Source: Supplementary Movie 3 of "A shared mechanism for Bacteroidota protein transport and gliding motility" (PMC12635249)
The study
The authors use genetics, biochemistry, structural work and live single-molecule imaging to study gliding and the Type 9 Secretion System in the rod-shaped soil bacterium Flavobacterium johnsoniae. SprB is the cell-surface adhesin used for gliding. PorG is an outer membrane protein whose periplasmic tail carries two cysteines, Cys225 and Cys227.

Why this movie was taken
It follows SprB in living cells with mutations in porG; the accompanying text concerns replacement of one or both cysteines. SprB carries a HaloTag sparsely labelled with the far-red dye JFX650, so bright spots report labelled SprB molecules. Cells are on agarose pads; there is no separate marker for the cell body. Raw greyscale epifluorescence, one square field at a time, 32.7 x 32.7 µm, 30 ms continuous exposure, about 33 frames per second, played in real time. The first and last frames show different fields, so strains are probably shown one after another; their order, and whether wild type is included, are unsure. No clock or scale bar is visible in these two frames.

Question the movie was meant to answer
How do individual SprB molecules behave in cells with altered PorG cysteines, and does this differ between strains or between molecules?

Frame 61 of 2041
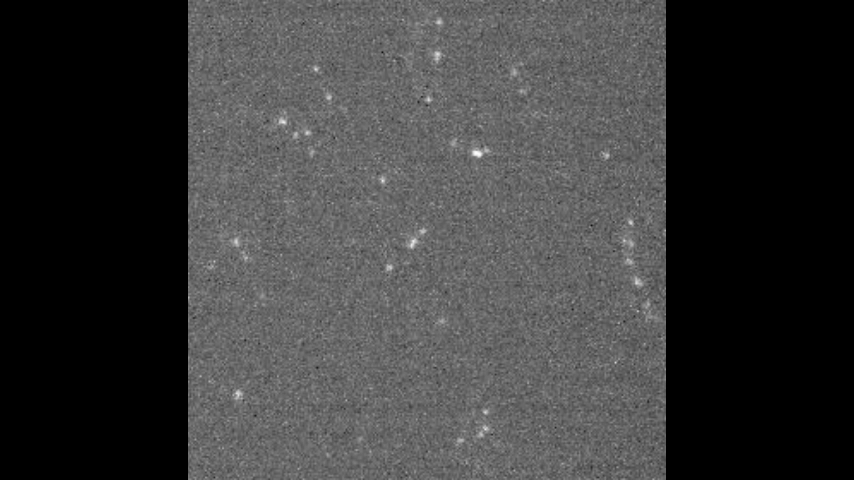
Flavobacterium johnsoniae glides by moving the giant adhesin SprB over its surface. From other work, the Type 9 Secretion System exports SprB across the outer membrane, and motors in the inner membrane (GldL and GldM), driven by the proton motive force, then propel it along a closed helical track at roughly 2 µm/s (PMC8986121, PMC12239597). PorG sits in the outer membrane, and in P. gingivalis it crosslinks to the periplasmic PorK-PorN ring (PMC4980022), the equivalent of GldK-GldN, which is thought to help couple these motors to the surface. Its two periplasmic cysteines could form disulfides, with each other or with a partner, so replacing them tests whether that chemistry matters for exporting or driving SprB.

The movie opens on porG C225S cells. Cys225 is replaced by serine, so the Cys225–Cys227 bond cannot form, but Cys227 remains free to bond with a partner. The labelled SprB molecules are few and well separated, roughly thirty spots across the field. Several line up in short rows, one about 6 µm long, which suggests adhesins spread along single rod-shaped cells or cells end to end, though the bodies are unlabelled. The brightest, elongated spots are probably neighbouring molecules, because transport at normal speed would smear a spot by less than 0.1 µm in 30 ms. SprB is therefore present in these cells, but one frame cannot show whether it is at the surface, or whether it is driven, diffusing or stationary.

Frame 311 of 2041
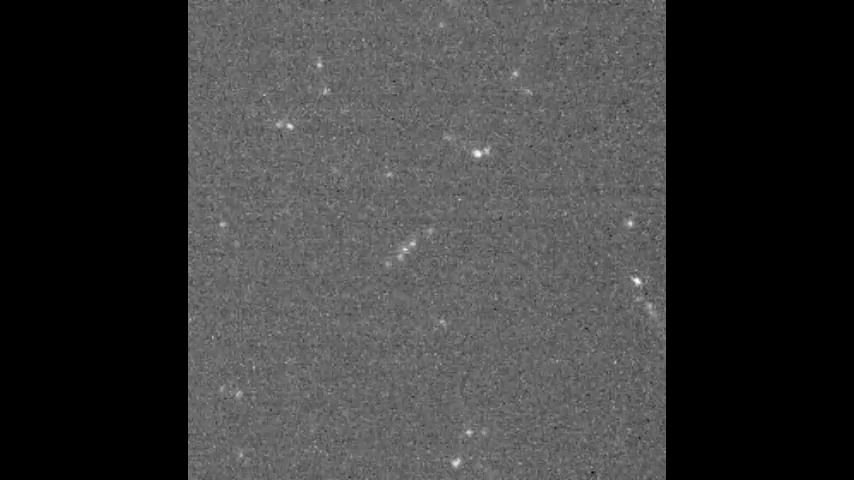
The porG C225S cells are driving SprB from one cell end to the other, so losing Cys225, and with it any Cys225–Cys227 disulfide, leaves motor coupling intact. In most cells at least one adhesin sweeps the full 4–6 µm length at a steady speed, turns sharply at what must be the pole and sweeps back. In a short cell just above the field centre, a lone SprB covers about 4 µm in 1.5 s each way, about 2.5 µm/s. Such straight, constant-speed strokes mean motor-driven transport; a diffusing molecule would keep changing direction. The central row, about 4 µm long, holds several SprB shuttling out of step, which is why its pattern keeps changing. The cells themselves stay in place, so SprB can be moved without gliding, presumably when it is not gripping the substrate.

Molecules on one cell need not move alike. In one upper cell a slow SprB takes about 6 s, with pauses, to go the length that a faster one covers in about 2 s. Wild-type cells also carry SprB at different speeds, and one can overtake another, hence the proposal of several lanes (PMC9870892).

A minority of adhesins, including a bright spot and its close neighbour, stay fixed while another SprB passes them along the same cell. These are probably stuck to the substrate or uncoupled from the track, because the motors around them are evidently powered.

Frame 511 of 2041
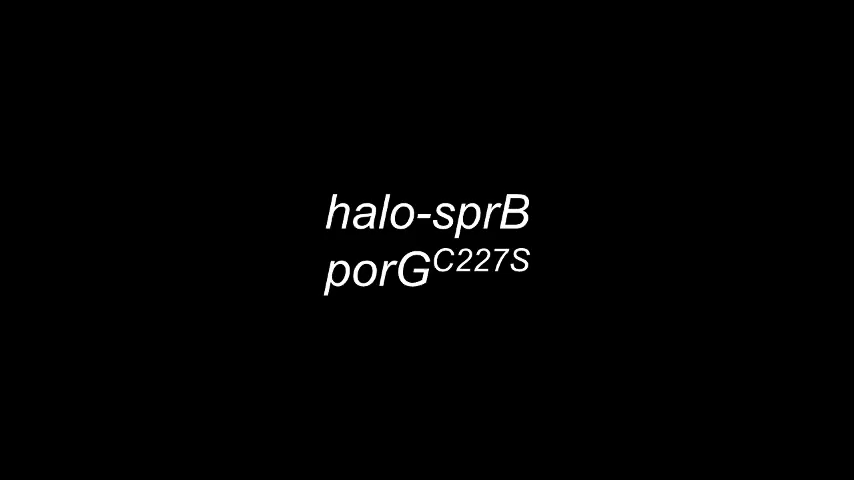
The porG C225S cells keep SprB shuttling to the end of their segment, with no sign that transport fades. The lone SprB in the short cell repeats its 4 µm strokes at about 2.5 µm/s, turning at the same two ends each time, and the adhesins in the central row keep crossing and separating because they sweep the same cell out of step. Cys225 is therefore dispensable for sustained propulsion, at least while Cys227 is present.

The bright close pair stays put throughout, while another SprB runs along more than 5 µm of the same cell and passes it in both directions. Several other cells likewise hold one fixed SprB beside a shuttling one. Immobility is therefore a property of single molecules, probably anchored to the substrate or off the track, and a fixed adhesin does not block the route.

The movie now turns to porG C227S cells. Serine replaces Cys227, which again prevents a Cys225–Cys227 disulfide but this time leaves Cys225 free, possibly to bond with another partner. The card shows no SprB yet, so the mutation's effect is still unknown.

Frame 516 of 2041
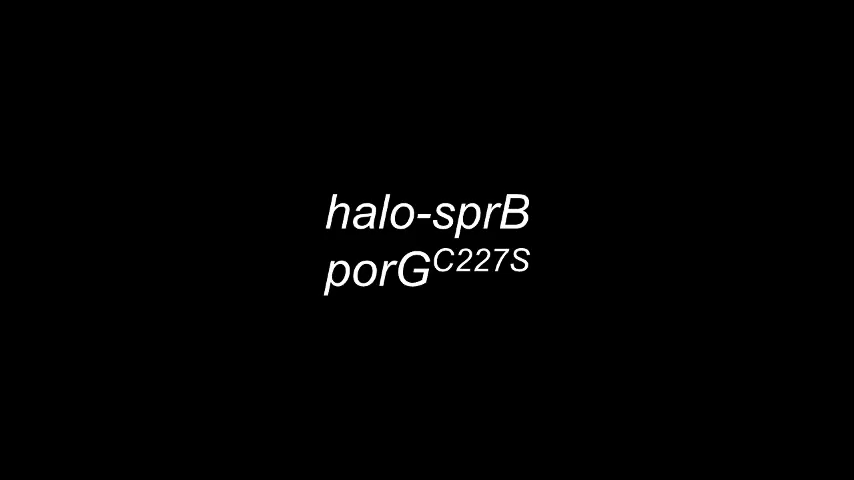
No SprB in porG C227S cells can be seen yet, because the strain card is still showing; the 0.15 s since the last note adds nothing about how this mutant exports or drives its adhesin. The card does confirm that these cells carry the same Halo-tagged SprB, so adhesin movement can be compared with the C225S cells using the same reporter.

Two outcomes would be informative once the cells appear. If SprB is present but mostly stationary or only jittering, coupling to the motors would have failed. Loss of the Cys225–Cys227 disulfide could not be the reason, because the C225S cells also lack it and drive SprB well; a wrong bond made by the unpaired Cys225, or a special need for Cys227, would be likelier. If SprB again sweeps along cell-length lines, Cys227 would be dispensable for transport. Very few spots would be harder to read, since sparse labelling or bleaching could mimic poor export.

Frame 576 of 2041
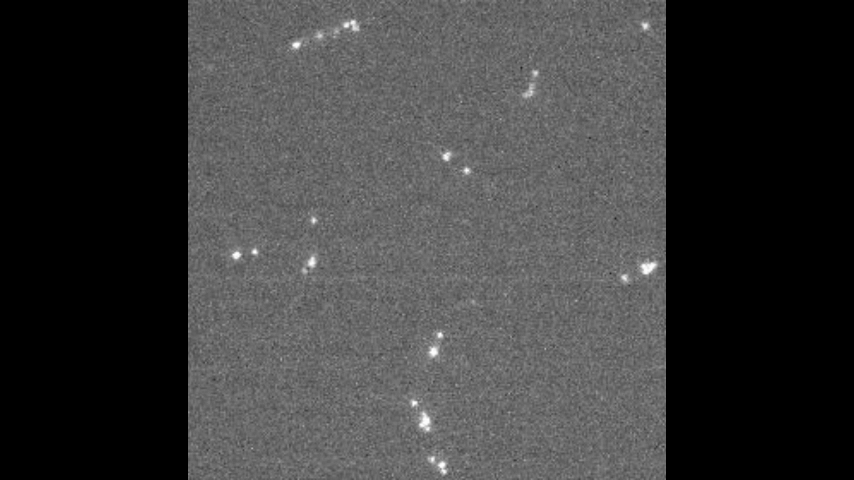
The porG C227S cells still make SprB. Some two dozen labelled adhesins are visible in about ten groups, against roughly thirty at the start of the C225S cells. Losing Cys227 has therefore not abolished SprB production or stability. Abundance alone does not show export, however: in a companion movie ΔgldK cells, which lack a core part of the secretion system that takes SprB to the surface (PMC8444969), are also full of labelled SprB, so the dye must reach unexported molecules too.

The adhesins are spread along presumed cell bodies: one row spans about 4 µm, while other cells carry pairs 1–2 µm apart. The larger bright clumps probably contain several neighbouring SprB molecules, since motor-driven travel would barely smear one during the exposure. This is the first view of these cells, so whether SprB is at the surface and being propelled remains open. Spread along the cell is compatible with transport, diffusion or stalled molecules.

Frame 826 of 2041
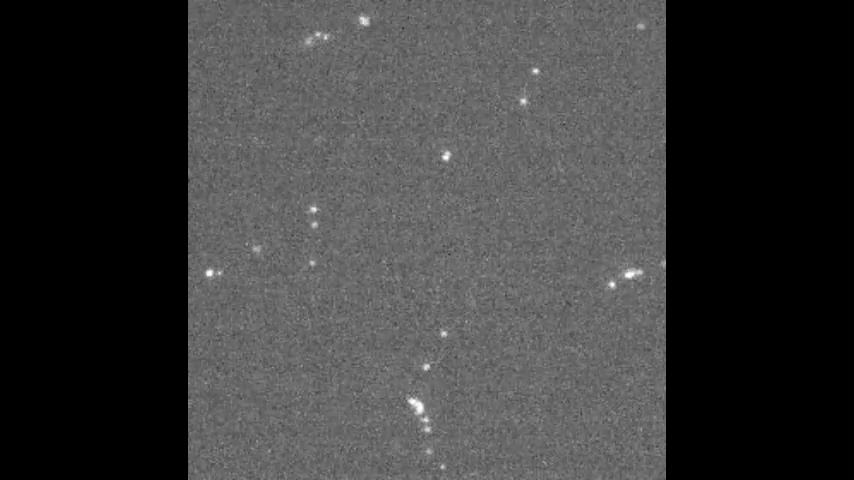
The porG C227S cells propel SprB, so neither Cys227 nor a disulfide with Cys225 is essential for coupling the adhesin to its motors while Cys225 remains. In nearly every cell SprB sweeps end to end in straight, steady strokes and turns at the cell ends. In one cell two SprB travel together along a line over 4 µm long, then separate and shuttle out of step; in another a bright SprB covers about 3.6 µm in 1.5 s. Strokes run at about 1.6–2.6 µm/s, close to those in the C225S cells. Because only a surface adhesin on the gliding track would be expected to move like this, SprB is also being exported. The lines stay in place, so adhesins move while the cells do not glide.

Not every SprB moves. In the upper cell and in the one left of the field centre, a fixed SprB is passed repeatedly by a moving one, so immobility is local, from substrate adhesion or lost track coupling, rather than a cell-wide power failure. Two fixed spots near the field centre lie where no moving SprB outlines a cell, so they may be adhesins left on the substrate; one of them fades in steps and disappears, as bleaching labels would. Subtler defects in speed or moving fraction remain possible.

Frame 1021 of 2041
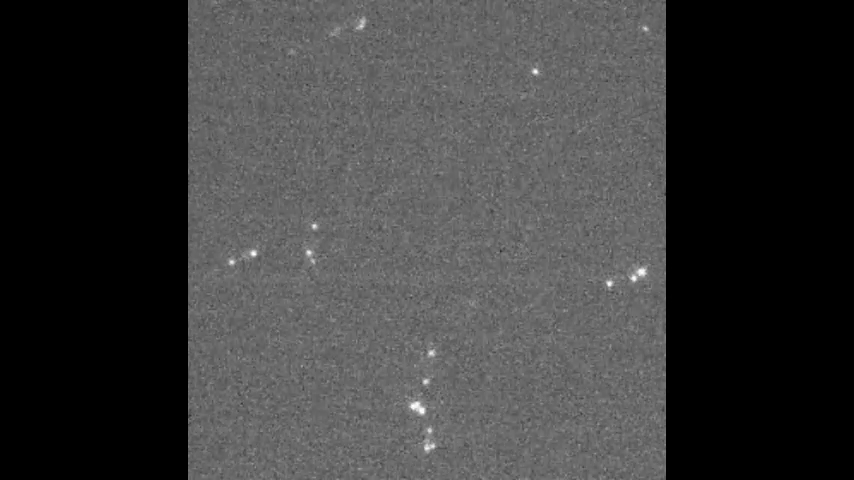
In the porG C227S cells, SprB transport continues, with moving and stationary adhesins side by side on single cells. In the cell left of the field centre, two SprB molecules hold their places for about 6 s while a third shuttles past both along a line nearly 6 µm long, one stroke taking about 2.3 s, or 2.6 µm/s. In the upper cell, one SprB also stays fixed while a partner passes it in both directions before disappearing. In other cells several SprB sweep end to end together, turning at the same cell ends.

The motors of these cells are therefore powered, and a stationary adhesin does not block the route. The stalled SprB may be held by the substrate, disengaged from its track, or perhaps not fully released from export. The C225S cells, which keep Cys227, also had fixed adhesins, so these cannot be blamed on losing Cys227 alone, although both strains lack any Cys225–Cys227 bond. The remaining stationary spot near the field centre dims in steps and then goes out without moving, as several labels bleaching in turn would, so it probably held more than one labelled SprB.

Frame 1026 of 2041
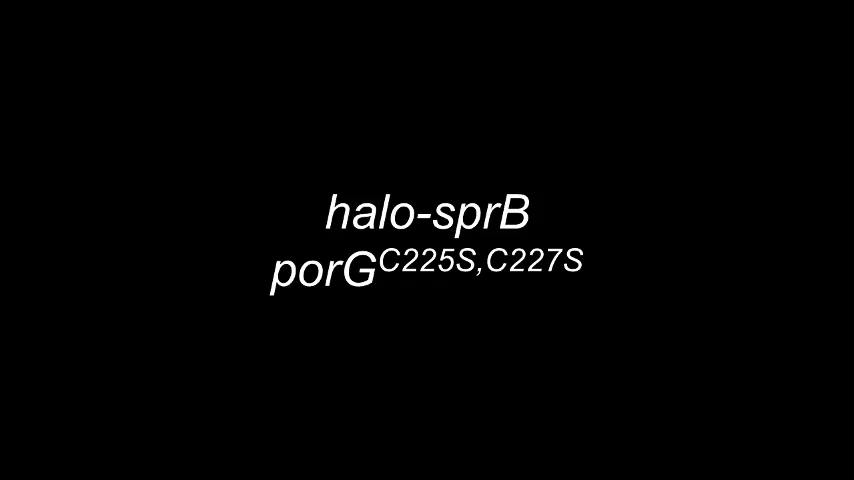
The movie now leaves the porG C227S cells for the double mutant, porG C225S,C227S, which carries the same Halo-tagged SprB. No SprB is visible yet behind the strain card, so nothing is known about transport here.

With both cysteines replaced by serine, this tail can form neither an internal disulfide nor a bond to a partner. In each single mutant one cysteine was still free to make such a bond, and both strains drove SprB from end to end. GldK is a plausible partner: in *Porphyromonas gingivalis* PorG crosslinks to PorK, the GldK equivalent (PMC4980022), and the study's own animation marks a PorG-reactive cysteine on PorK.

This makes the double mutant the sharper test. If SprB still travels normally, neither cysteine would matter for propulsion. If SprB is present but often fails to travel, either cysteine on its own is probably enough for motor coupling and at least one is needed to make it reliable. Fixed adhesins alone would not show a defect, because both earlier strains had some.

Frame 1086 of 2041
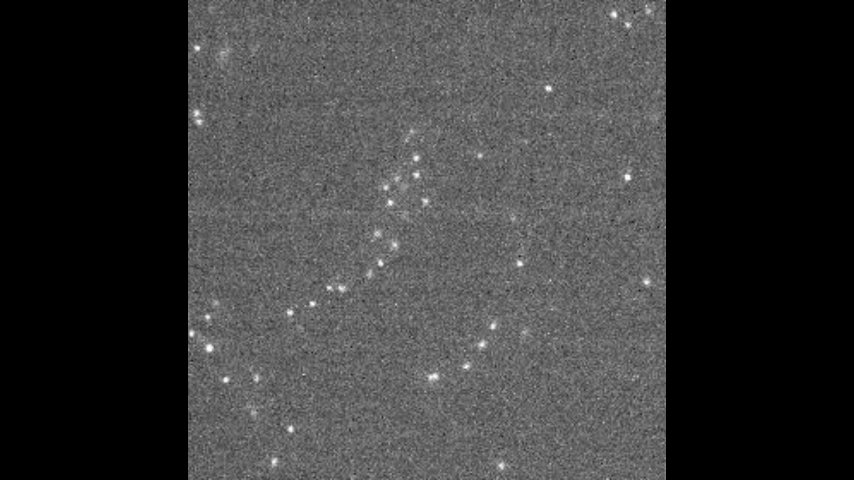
The porG C225S,C227S cells still make SprB. About forty labelled adhesins are visible, at least as many as in either earlier strain's first view. Removing both cysteines, and so every disulfide this tail could form, has therefore not caused an obvious collapse in SprB production or stability. Cell density and labelling may differ between fields, however, and a count cannot show export, because cells with a disabled secretion system can hold plenty of labelled SprB too.

The adhesins are also not all gathered at one site per cell. One row of four or five spans about 5.5 µm, compatible with a single long cell, while the central chain runs beyond 8 µm and probably covers several neighbouring or end-to-end cells. A few dim, diffuse spots may be SprB above or below the focal plane, or molecules moving during the exposure.

This spread fits driven, diffusing or stalled SprB equally well, so whether motor coupling survives without either cysteine remains untested until these molecules can be followed.

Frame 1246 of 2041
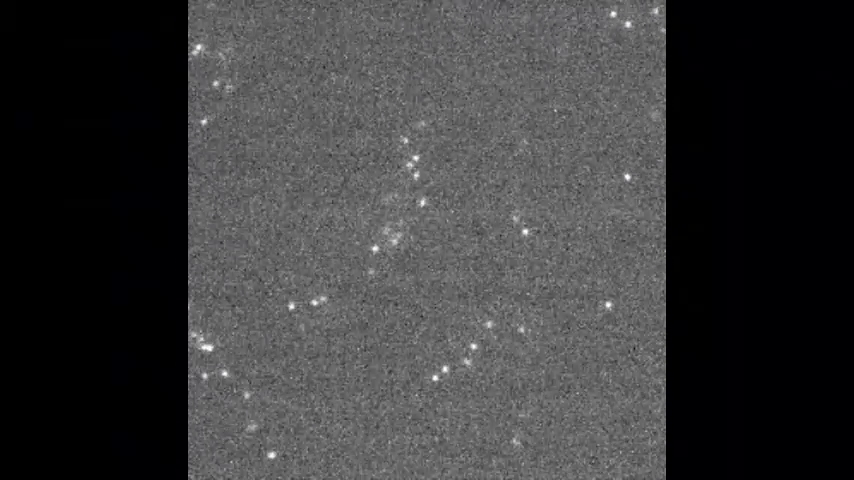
The double-mutant cells can still propel SprB, but not in every cell, so the PorG cysteines seem to make motor coupling reliable rather than possible. The clearest driven case is a lone SprB near the right edge. It sweeps nearly 4 µm in about 1.5 s, turns, and sweeps back, at about 2.5 µm/s, similar to both single mutants. A SprB at lower left makes strokes of almost 6 µm, and in the diagonal row below centre several adhesins shuttle past one that stays fixed.

Other cells behave in a way hardly seen in the single mutants. In a cell beside the central chain, a lone SprB jumps back and forth by up to half a micrometre or more between views 0.12 s apart, without keeping a direction. That looks like diffusion, as expected of SprB that is not engaged with the moving track, and several SprB at lower left wander in the same way.

Other SprB molecules hold still, including two in the central chain. One right of centre rests for about 2 s, then creeps steadily at roughly 0.6 µm/s, so a stationary molecule may be only temporarily held.

Either cysteine alone was enough in the single mutants, so a bond made by whichever remained, perhaps to GldK, may normally keep SprB coupled; that is a guess.

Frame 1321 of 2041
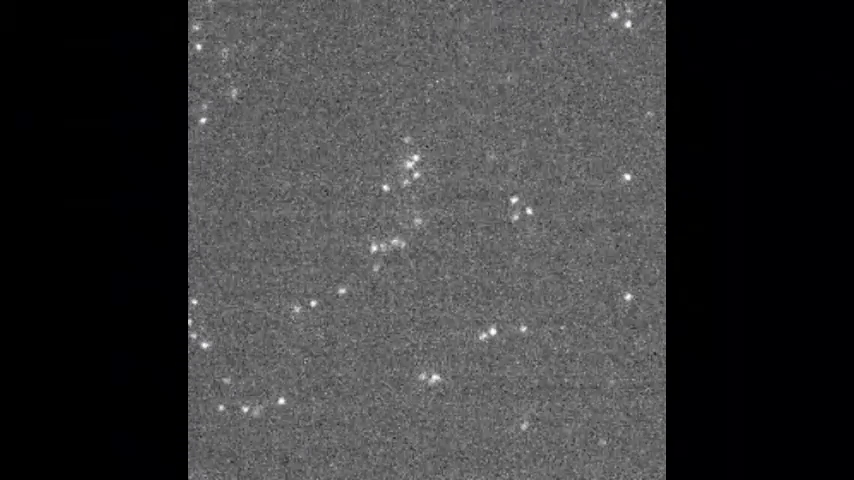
The double-mutant cells that drive SprB go on doing so, and their adhesins reverse near what are probably the cell poles. The lone SprB near the right edge travels about 3 µm outward in 1.5 s, then turns and starts back. A bright SprB at lower left moves a short way outward, reverses, then covers more than 4 µm in under 2 s. Both move at about 2–2.5 µm/s, so powered movement is not confined to one unusual cell. Turning may reflect a closed track that loops at the pole, as proposed for *Flavobacterium* gliding, but the turn itself is not resolved here.

In other cells SprB still wanders instead. The lone SprB beside the central chain, which had kept to one end, now roams over some 3 µm in irregular jumps that often change direction in mid-cell. Uncoupled, diffusing SprB would behave this way, and neighbouring cells with steady shuttles show that the medium or energy supply is not generally failing.

In the diagonal row, several SprB converge on a stationary one and briefly merge into one bright spot before separating. This is probably overlap rather than binding, and shows that adhesins can gather beside a stalled neighbour without displacing it. Two SprB in the central chain also remain fixed. A fixed spot at right lies where no moving SprB marks a cell, so it may be stuck to the substrate.

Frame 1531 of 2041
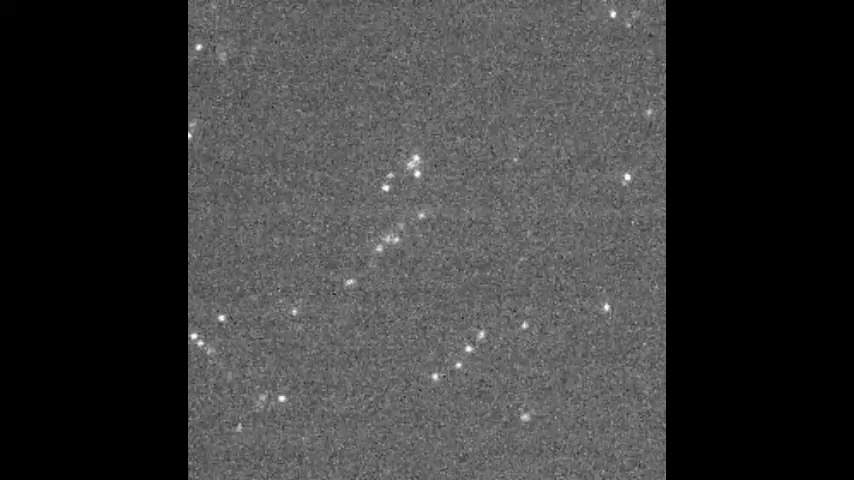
In the double-mutant cells that drive SprB, transport keeps going, but it is not always smooth. At lower left, a bright SprB travels nearly 6 µm in about 2.5 s, turns and returns in the same time, 2.2–2.3 µm/s in both directions, as expected for motor-driven shuttling. The lone SprB near the right edge, which had swept its line at about 2.5 µm/s, slows for one stroke: it takes over 3 s to cross about 3.5 µm, nearly stopping for 0.7 s part-way, then returns faster. It probably lost its grip on the moving track for a moment and regained it. The diagonal row still bunches and spreads around its fixed member.

Elsewhere SprB remains unpowered. The lone molecule beside the central chain and those in some lower-left cells keep jumping to and fro at random, while SprB at upper left and in the central chain hold still for all 6.3 s. Driven, diffusing and fixed adhesins thus persist side by side in one field, so the loss of both cysteines weakens coupling in some cells without abolishing it.

Right of centre, the slow creeper reaches the end of its line and is lost from view, and the fixed SprB it had passed goes out in place, probably by bleaching. Fewer visible SprB need not mean less export.

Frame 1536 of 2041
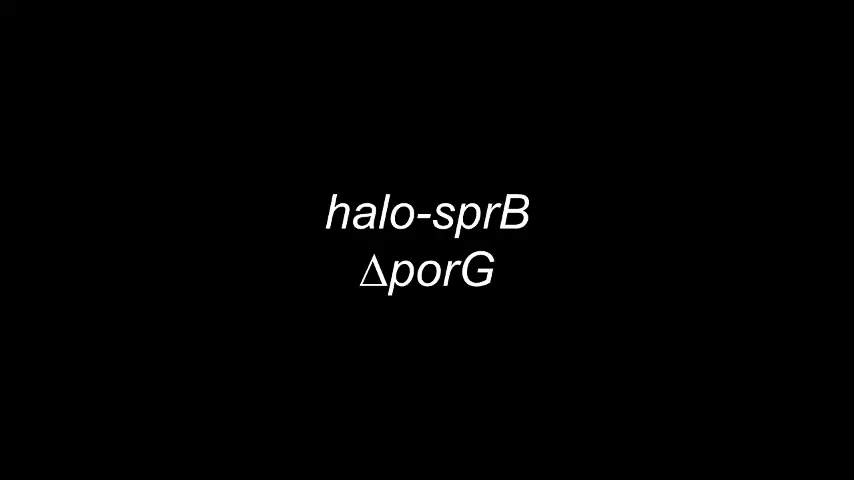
The movie now turns to ΔporG cells, which lack the whole PorG protein rather than just its cysteines. No SprB is visible behind the strain card, so its export and movement here are still unknown. The reporter is the same Halo-tagged SprB.

This is a harsher test. Some double-mutant cells kept shuttling SprB to the end while others let it diffuse, so the cysteines support transport without being strictly needed, and the rest of PorG may still anchor the GldK-GldN rings to the outer membrane. In *Porphyromonas gingivalis*, PorG is needed for Type 9 secretion.

If SprB still sweeps along these cells, PorG itself is not essential for propulsion. If SprB is plentiful but only jitters or stays fixed, motor coupling has probably failed, though molecules trapped in the periplasm could look similar. Few or no spots would favour an export defect or degradation of unexported SprB, although sparse labelling or low cell density could mimic this.

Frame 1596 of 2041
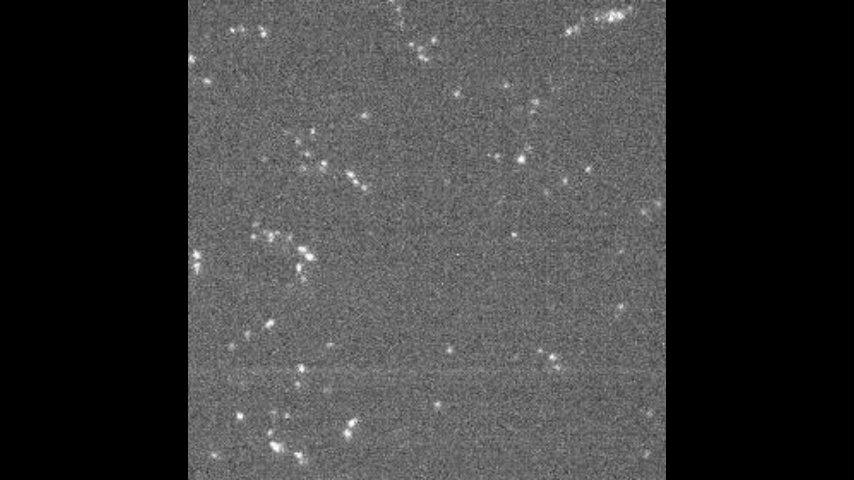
The ΔporG cells still make SprB, and in quantity: some sixty to seventy labelled adhesins are visible, more than in the first view of any earlier strain. That argues against wholesale degradation of SprB when PorG is missing, though higher cell density or heavier labelling could contribute. It does not show export. In a companion movie, ΔgldK cells, whose secretion system lacks a core part, also hold many labelled SprB, so some or many of these molecules could be trapped in the periplasm. Whether F. johnsoniae needs PorG for secretion, as *P. gingivalis* does, is therefore still open.

The adhesins are not confined to one place per cell. A row near the top right spans about 5 µm, and a diagonal chain on the left runs over 6 µm, perhaps along more than one cell. Other SprB are single or in close pairs.

This is a single view of these cells, so whether the motors still drive SprB without PorG, or leave it diffusing or stalled, is untested.

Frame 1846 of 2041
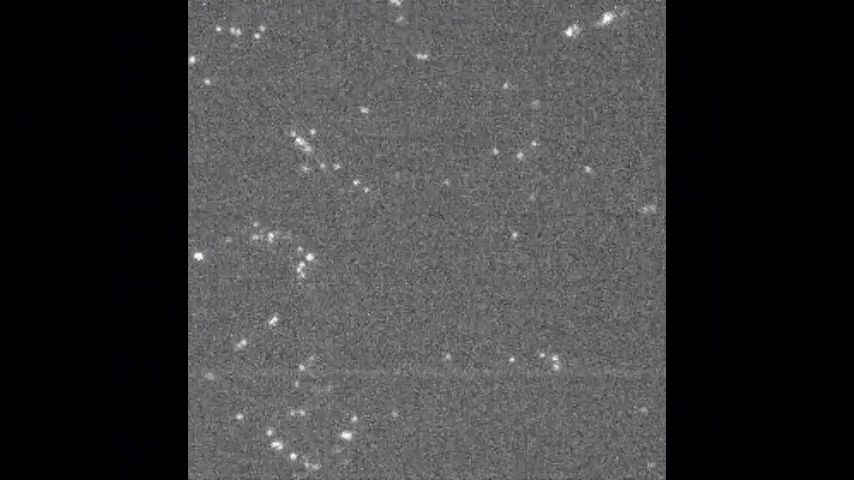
The ΔporG cells have largely stopped driving SprB: without PorG the adhesin mostly sits still or wanders, and no cell shows the end-to-end shuttling that filled the single mutants. Many SprB keep their places for seconds. Others shift irregularly and turn back after a few tenths of a micrometre, as diffusing molecules do. In a lower-left cell about 3 µm long, SprB jumps to and fro beside a fixed adhesin, by up to half a micrometre in 0.12 s and with no direction kept from one step to the next. In the top-right row the groups only drift slowly between fixed members, so their regrouping does not need a motor.

One SprB in another lower-left cell crosses about 2 µm in under 2 s. This could be a brief driven run or chance, and such crossings are rare.

Crowding is not the explanation, since equally crowded C227S cells showed clear shuttles. SprB is abundant, so what has failed is probably its coupling to the motors, its export to the surface, or both: PorG may be needed to hold the GldK-GldN rings in place. The double mutant, with some cells driving SprB and others not, lies between this and the single mutants.

